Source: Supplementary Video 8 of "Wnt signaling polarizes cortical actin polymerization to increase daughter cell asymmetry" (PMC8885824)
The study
The authors film the Q.p neuroblast dividing in living, anaesthetised first-stage (L1) C. elegans larvae, and test what actin assembly at the cell cortex, and the signals that control it, do in this division.

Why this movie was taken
It is part of the basic description of where actin regulators are during the division. WSP-1 is the worm WASP protein, which promotes actin nucleation by the Arp2/3 complex. Green is GFP::WSP-1 (GFP knock-in); magenta is mCherry on the plasma membrane and on histone (chromosomes), marking Q-lineage cells. No mutation or treatment is stated. Single panel, spinning-disk confocal, one frame every 30 s, printed clock 0.0 to 13.0 min. Labels mark QR.p, the neighbouring Q-lineage cell QR.ap, and later the two daughters QR.pa (anterior daughter, left) and QR.pp (posterior daughter, right). Green signal outside the magenta cells is not explained. No scale bar is visible in the frames seen.

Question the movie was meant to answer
Where is WSP-1 in the QR.p cell as it divides, and does its distribution change over time?

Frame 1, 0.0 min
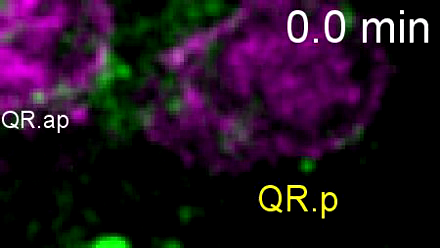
QR.p is a migratory neuroblast of the right Q lineage, seen here before division. From other work, this lineage moves anteriorly in the L1 larva, and QR.p divides unequally: the larger anterior daughter, QR.pa, goes on to make neurons, while the smaller posterior daughter, QR.pp, dies by apoptosis (PMC11125515). Such a division needs a spindle to separate the chromosomes, an actomyosin ring to cut the cell, and a cortex whose mechanics may differ between the two ends. WSP-1, once activated, typically by Cdc42 and phosphoinositides at the membrane, switches on Arp2/3 to build branched actin, so its location suggests where such actin could form, though it does not measure actin itself.

The histone marker fills a broad, mottled nucleus in the posterior part of the cell, with no metaphase plate, so QR.p is in interphase or perhaps early prophase. Its cytoplasm tapers anteriorly toward QR.ap, a shape that probably remains from migration. GFP::WSP-1 is sparse and patchy: most of it lies in foci in the anterior cytoplasm or cortex, with only a short stretch along the posterior edge. Because the nucleus fills the posterior part and has almost no WSP-1, this may only show where the cytoplasm is, rather than a polarised cortex. The stronger WSP-1 between the two cells lies largely outside their membranes and probably belongs to surrounding tissue, since a knock-in reports expression in every cell that uses the gene.

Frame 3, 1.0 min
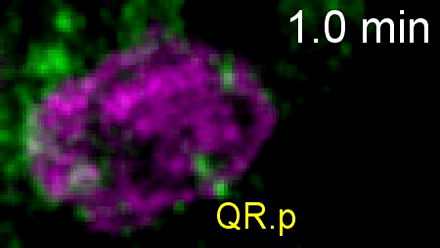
QR.p is probably preparing for mitosis. Its front now looks broad and blunt rather than tapered, which would fit a migratory cell withdrawing its leading edge, but the cell is still a long, angular oval about as long as at 0.0 min, so real rounding is not shown. The histone signal is uneven and clumpy but not gathered into a plate, which fits interphase or early chromosome condensation; the two cannot be separated here. The abrupt displacement of QR.p and loss of QR.ap from view between 0.5 and 1.0 min reflect a shifted view, not migration, and a changed focal plane could account for much of the new outline.

GFP::WSP-1 now overlaps a stretch of the anterior membrane and a patch just inside it, while separate foci sit on the posterior flanks. The anterior third of QR.p carries about twice the WSP-1 of the posterior third. This could be early anterior recruitment, but the surrounding tissue also brightens in this frame, strong neighbouring signal abuts that edge, and the patches changed between successive frames, so stable polarity is not yet established.

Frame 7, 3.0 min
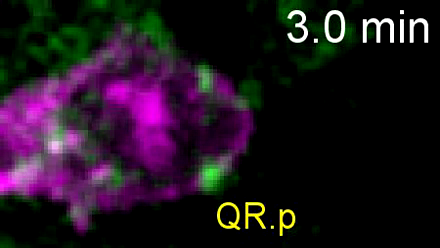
QR.p has entered mitosis and is lining up its chromosomes. The clumped histone signal draws together by 2.0 min, becomes a band by 2.5 min and is now a compact bar across the anterior–posterior axis, with one bulge on its anterior side. This is late prometaphase or metaphase, with spindle microtubules, unlabelled here, presumably doing the aligning. The plate lies slightly nearer the posterior end, nearly 60% of the way back at 2.5 min, when most of the cell was in view. In other work the unequal Q.p division depends on the spindle (PMC11125515), and such an offset would favour a smaller posterior daughter. QR.p remains angular, so there is little mitotic rounding yet, and its front now runs out of view, perhaps overlapping QR.ap.

GFP::WSP-1 is biased toward the anterior part of QR.p, though not as a cortical line. From 1.5 to 3.0 min patches keep changing across the anterior cytoplasm and edge, and the anterior third holds about 1.2 to 2.4 times the WSP-1 of the posterior third. The posterior interior is nearly empty; its signal is mostly two persistent foci at or near the cortex on the posterior flanks, bright enough to hide much of the bias at 3.0 min. Overlap with QR.ap or tissue above and below could supply part of the anterior signal.

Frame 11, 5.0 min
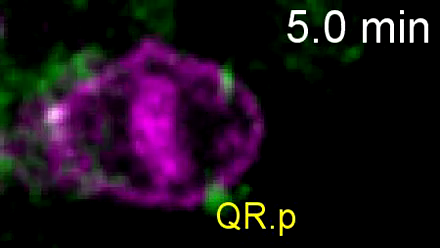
QR.p is holding in metaphase: its chromosomes stay in one bar across the anterior–posterior axis, losing the anterior bulge by 3.5 min and loosening briefly at 4.5 min, without splitting. Unlabelled spindle microtubules are presumably balancing the plate while the last attachments satisfy the spindle checkpoint. The posterior outline has become smoother and more curved, which fits modest mitotic rounding, though a corner remains on one flank. The plate does not move closer to the posterior membrane: it stays a little behind the middle, about 54–59% of the way back along the visible cell. How far off-centre it really is depends on whether the newly visible front is QR.p's own.

GFP::WSP-1 keeps its anterior bias without forming a stable cortical line. A faint, shifting meshwork fills the anterior third, at about 1.5 to 2.4 times the level of the posterior third, while the cytoplasm behind the plate stays nearly empty. A bright membrane spot at the front overlaps WSP-1 clearly only at 5.0 min, so recruitment there remains tentative. The two posterior-flank foci persist, but one now lies largely outside the membrane and may belong to neighbouring tissue rather than QR.p's cortex.

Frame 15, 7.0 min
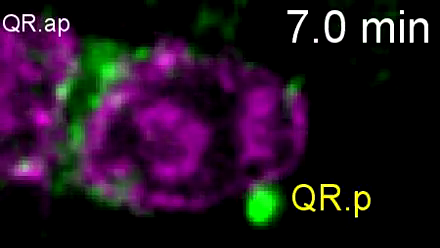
QR.p has entered anaphase. Its metaphase plate holds through 6.0 min, broadens slightly at 6.5 min, then appears as two separate chromosome masses at 7.0 min, so sister separation took about 30 s to become obvious, presumably once the checkpoint released separase to cut cohesin. The anterior mass looks like a ring and the posterior one a bar, probably because they are tilted differently. The posterior set lies closer to its end of the cell than the anterior set does, and the posterior end is narrower. With QR.p's own front now resolved behind QR.ap, the metaphase plate lay only slightly behind the middle, so most of the posterior bias probably arises in anaphase. From 6.0 to 7.0 min the front also blunts and the cell shortens by about a tenth, which fits late rounding or a changed optical section. Slight flank indentations may be early furrowing.

GFP::WSP-1 moves from a mesh in the anterior cytoplasm toward the edge: it overlaps the anterior membrane in patches from 5.5 min and lies on both anterior flanks at 7.0 min. The anterior edge is then about three times as bright as the posterior edge, though neighbouring signal in the gap before QR.ap confounds this. One posterior-flank focus persists; the other is now clearly outside QR.p, so it is not a cortical pool of this cell.

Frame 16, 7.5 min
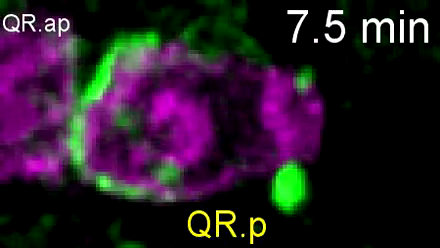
QR.p is in later anaphase and its spindle is pulling the sister chromatids further apart, by about a fifth in 30 s, while the cell lengthens by about a tenth. The posterior set now sits nearer its end membrane in a narrower compartment, whereas the anterior set has more cytoplasm ahead of it than before. QR.p's front has advanced and nearly closed the gap to QR.ap, and its posterior end has moved back; because QR.ap and the bright neighbouring structure shift backward too, the frames do not settle which end extends more. Unequal spindle forces or a cortex that yields differently at the two ends could explain this, neither measured here. One flank slopes inward between the two sets, probably early furrowing, but no ring or complete cleavage is visible.

GFP::WSP-1 now forms a nearly continuous arc around the anterior end and both anterior flanks, against patches at 7.0 min; the anterior edge brightens by over half, far more than the surrounding tissue. Because it follows QR.p's contour, even along the flank away from QR.ap, this strengthens the case for anterior cortical enrichment, where Arp2/3 could build branched actin. A focus also lies just inside that far flank. The brightest stretch lies just outside the membrane marker, so neighbouring tissue or QR.ap may contribute. The posterior end has only a flank focus.

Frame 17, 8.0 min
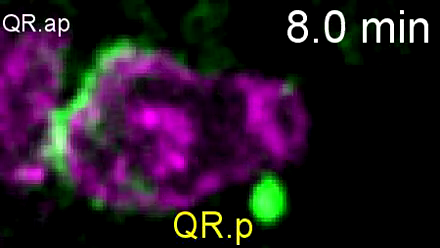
QR.p is still in late anaphase, and its spindle has slowed or paused: the two chromatid sets keep about the same spacing and the cell about the same length. Most of the separation was therefore made in the first 30 s, before 7.0 min, when the sets already stood more than four fifths as far apart as now; the step to 7.5 min added the rest. The posterior set is now a tilted bar with a thin gap between it and the end membrane, so the chromatin is not pressed against the cortex. Both flanks bend inward between the sets, more convincingly than before, which fits an actomyosin ring starting to constrict nearer the posterior end. The cytoplasm remains continuous.

GFP::WSP-1 persists along the anterior end and one anterior flank, but on the other flank the arc has shrunk to a spot and faint inner patches. That weakens the continuous-arc argument from 7.5 min, although the surrounding tissue also dims in this frame, so a focal change may contribute. Anterior bias still holds, as the posterior keeps only a dimmer flank focus, though the brightest stretch faces QR.ap and could belong partly to it or to neighbouring tissue.

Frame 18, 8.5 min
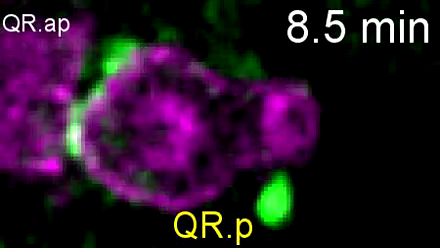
QR.p is probably starting cytokinesis: both flanks now step in sharply behind a rounded anterior bulb, which fits an actomyosin ring tightening posterior to mid-cell. The region behind the step is still about as wide as the small posterior compartment, so there is no thin neck and the cytoplasm looks continuous. This shape already foreshadows a large QR.pa and a small QR.pp. The chromatid sets keep their spacing and the cell its length, so elongation remains stalled while the cortex reshapes; QR.p and QR.ap have shifted together, which is not cell movement. The anterior chromatin looks more diffuse, through tilt, focus or early decondensation.

GFP::WSP-1 still lines the anterior end, overlapping membrane most strongly where QR.p faces QR.ap, so either cell could contribute. Along one anterior flank its brightest part lies outside QR.p, but fainter overlap on the other flank supports a pool in QR.p itself. WSP-1 is only faint and patchy near the furrow and weak at the posterior end, so it shows no clear furrow enrichment.

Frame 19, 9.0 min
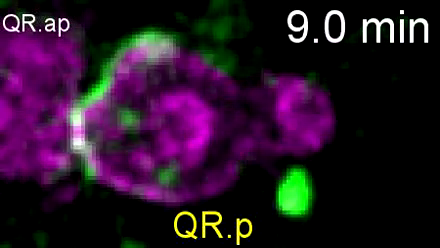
QR.p is advancing through cytokinesis: the region behind the anterior bulb has narrowed until it is slimmer than the posterior compartment, which has become rounder. An unlabelled actomyosin ring is presumably closing there, though dim material still bridges the future daughters, so separation is not shown. The posterior compartment and its chromatin have moved farther from the anterior end, so lengthening has resumed modestly after the stall. However, the bright neighbouring structure moved with them, so tissue movement may contribute. The anterior chromatin now looks like a thick ring and the posterior set more curved, consistent with early telophase or a changed tilt.

GFP::WSP-1 again forms a continuous anterior arc, running from the QR.ap contact over one shoulder and overlapping membrane where QR.ap does not touch. This strengthens the case for a pool in QR.p's own cortex, inherited mainly by the future QR.pa. Two foci lie inside the anterior compartment, possibly vesicles. WSP-1 remains scarce at the furrow and posterior end, arguing against strong recruitment to the ring.

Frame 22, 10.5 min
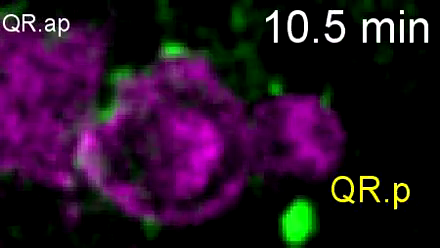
QR.p is nearing the end of cytokinesis: sharp clefts on both flanks now separate a large anterior compartment from a small posterior one, and a faint membrane-marked border lies between them. The unlabelled actomyosin ring has presumably closed most of the way, but complete separation is not shown. The stretch I described as slimming at 9.0 min now looks mostly like part of the future QR.pp, which broadens up to the cleft while overall length barely changes. The anterior chromatin fills into a rounder, broader mass and the posterior set looks diffuse, suggesting decondensation as nuclei re-form.

GFP::WSP-1 wraps the anterior end through 9.5–10.0 min and at 10.0 min swells into a bright spot just inside the membrane beside QR.ap. Two other foci, one deep in the anterior cytoplasm and one against the far flank, brighten over the same time; they could be vesicles or cortical patches seen face-on. At 10.5 min all three are gone and the arc has thinned to shoulder patches and weak overlap facing QR.ap. The surrounding tissue loses nearly half its WSP-1 signal in the same 30 s, so a focal or exposure change explains much of this and dispersal of the anterior pool is not established. WSP-1 remains faint at the cleft.

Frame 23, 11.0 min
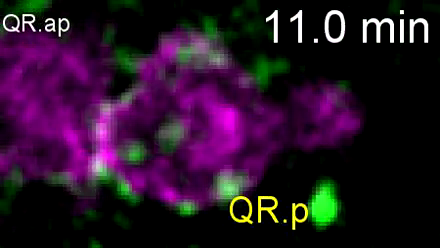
QR.p's two compartments are now joined only by dim material across a dark cleft, so the unlabelled ring has probably closed almost completely, though severing of the last bridge is not resolved. The future QR.pa tapers toward the cleft and the future QR.pp looks smaller and dimmer. Because overall length hardly changes, the cleft lies relatively farther back, but a jump this large in 30 s with both outlines altered suggests a different optical section at least as much as cytoplasm moving forward. Both chromatin masses remain diffuse, with one brighter strip in QR.pa.

GFP::WSP-1 is again clear in QR.pa although the surrounding tissue is dimmer than before: it overlaps membrane facing QR.ap and on one shoulder. The bright patch against the opposite flank lies close to where the flank focus stood at 10.0 min, so it is probably that focus returning to view, and two foci are again seen in the anterior cytoplasm. The fading at 10.5 min was therefore probably mostly a focal effect. WSP-1 is now spread in patches rather than a single anterior arc, while QR.pp and the cleft still have little, keeping most of it in the larger daughter.

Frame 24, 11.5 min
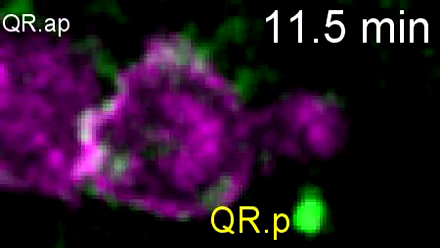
QR.p is still in the last stage of cytokinesis. QR.pa now has a rounded rear bordered by membrane, and QR.pp tapers toward it through a dim strand along one flank. That strand could be the remaining intercellular bridge or overlapping membranes, so abscission remains unproven. The cleft again lies nearer QR.pa although overall length has not changed, so the backward jump at 11.0 min was mostly a focal effect; the tapered material I assigned to QR.pa then probably belongs at least partly to QR.pp. The shared shift of both daughters and the bright neighbouring structure is not migration. QR.pa's chromatin remains broad and diffuse, consistent with a re-forming nucleus.

GFP::WSP-1 again follows QR.pa's membrane from the QR.ap contact to one shoulder, supporting a retained anterior pool. The posterior-flank patch has dimmed and stretched along the inner side of the membrane, and one interior focus has nearly faded, so these pools are changeable or drifting through focus. Only a faint speck lies beside the cleft, too weak to indicate recruitment, and QR.pp still has little WSP-1.

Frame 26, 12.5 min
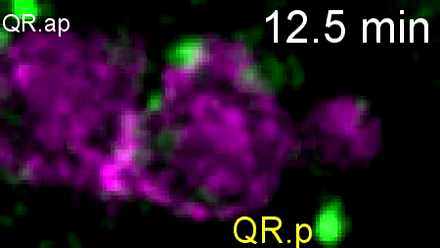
QR.p is close to completing cytokinesis, if it has not already done so. QR.pp has become compact and rounded, and the dim strand that tapered toward QR.pa has shortened to a narrow, faint junction. This fits withdrawal or thinning of an intercellular bridge, but abscission is still unresolved. QR.pa keeps a rounded rear and a broad, mottled chromatin mass, consistent with a re-forming nucleus. The cells shift posteriorly together, so this is not migration.

GFP::WSP-1 brightens at 12.0 min into separate spots along QR.pa's contact with QR.ap, one just inside the membrane. By 12.5 min that contact has only faint overlap, while a strong spot sits on QR.pa's shoulder, partly outside the membrane, and a smaller one lies in the gap between cells. The surrounding tissue brightens about twofold at 12.0 min and dims again at 12.5 min, so much of this rise and fall is probably focal or an exposure change; only the shoulder spot, which stays bright as the rest dims, points to a local change. The posterior-flank patch has also faded. QR.pp keeps a small edge focus, and the cleft only faint specks.

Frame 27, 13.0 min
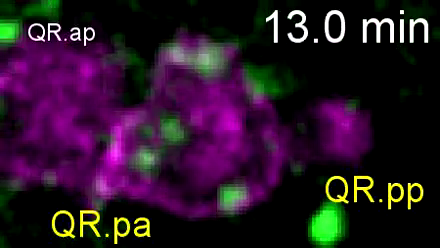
The division has produced a large QR.pa and a small, compact QR.pp, now labelled as separate daughters. Only very dim material spans the cleft, so the bridge has probably thinned further or been cut, though abscission is not resolved. QR.pa's chromatin remains one broad mass, set off from the rear membrane by a darker rim of cytoplasm, as expected for a re-formed interphase nucleus.

GFP::WSP-1 in QR.pa is redistributed rather than lost: it overlaps the membrane across the anterior shoulder, two foci brighten inside the anterior cytoplasm, and a strong patch returns on the inner side of the opposite flank, where one has come and gone since cytokinesis began. Such changes within 30 s could be turnover, vesicle movement or a focal shift. The QR.ap contact has little, and QR.pp keeps just its edge focus.

Across the movie, WSP-1 goes from scattered patches with a modest anterior bias before anaphase, to a bright anterior cortical arc during anaphase and early cytokinesis, then to patches mainly in QR.pa. This could bias branched actin toward the surviving daughter, but actin itself was not imaged.

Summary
QR.p divides unequally: a spindle separates its chromosomes and an actomyosin ring presumably cuts the cell off-centre; neither is labelled here, though the paper's NMY-2 movie shows myosin gathering at this cell's furrow. QR.p starts in interphase or early prophase (0.0 min), aligns its chromosomes by 3.0 min and holds a metaphase plate, slightly behind the middle, until about 6.0 min. Two chromatid sets are distinct at 7.0 min, already at more than four fifths of their 7.5 min spacing. By 7.5 min the posterior set lies near its end while the anterior set has more cytoplasm ahead of it, so much of the visible asymmetry arises in anaphase. The flanks bend inward by 8.0 min and step in behind a large anterior bulb by 8.5 min; a cleft separates unequal compartments by 10.5 min. At 13.0 min a large QR.pa and small QR.pp are labelled, though abscission is unresolved. GFP::WSP-1 is patchy with a modest anterior bias before anaphase, lines the anterior cortex during anaphase and early cytokinesis, then scatters into patches mainly in QR.pa. WSP-1 is known to activate Arp2/3, so branched actin could favour QR.pa. Actin was not imaged in this cell, but the paper's F-actin movie of another QR.p also shows actin mainly at the anterior end and then in QR.pa.

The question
The movie answers this partly. WSP-1 is mostly in the anterior part of QR.p, and its form changes. At 1.0–6.5 min it is a shifting set of patches, about 1.2 to 2.7 times as strong in the anterior third as in the posterior third. At 7.0–10.0 min it concentrates at the anterior edge, with the arc clearest at 7.5 and 9.0 min and the anterior edge about 3 to over 20 times as bright as the posterior edge. At 11.0–13.0 min it is in QR.pa as cortical patches and interior foci. The posterior end and QR.pp keep only small foci, and the furrow shows no clear enrichment. Anterior bias is well supported, but its strength and duration are uncertain: QR.ap and neighbouring tissue contribute signal at the anterior edge, and the whole field brightens and dims between frames (notably at 10.0–10.5 and 12.0–12.5 min). This is one cell, and it does not show whether WSP-1 causes the asymmetry.

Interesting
First, WSP-1 foci recur inside QR.pa's region (one at 7.5 min, then 9.0–10.0, 11.0 and 13.0 min), one of them repeatedly against the same flank. They could be endocytic vesicles, since WSP-1 aids endocytosis in worm oocytes (PMC2744924), or cortical patches seen face-on. The foci are clear; their identity is not. Fast z-stacks with clathrin or RAB-5 markers would distinguish these.

Second, the brightest anterior WSP-1 at 8.5 min lies where QR.p faces QR.ap, and the arc forms as QR.p's front closes on QR.ap, so contact might help recruit it. Confidence is low, because either cell could own that signal, the bias exists before contact, and the arc at 9.0 min extends beyond it. Ablating QR.ap, or tagging WSP-1 only in QR.p, would test this.

Third, QR.p lengthens by about a tenth between 7.0 and 7.5 min, then nearly stalls until 8.5 min, just as the anterior WSP-1 arc appears. In fly sensory organ precursors, branched actin at one pole sets which daughter is larger (PMC9928585), so WSP-1 could shape the anterior end here; unequal spindle pulling could also explain it. The lengthening is fairly certain; which end extends more is not, because the neighbours shift too, and the link to WSP-1 is speculative. Laser cuts to cortex or spindle, and WSP-1 depletion during mitosis, could separate these causes.

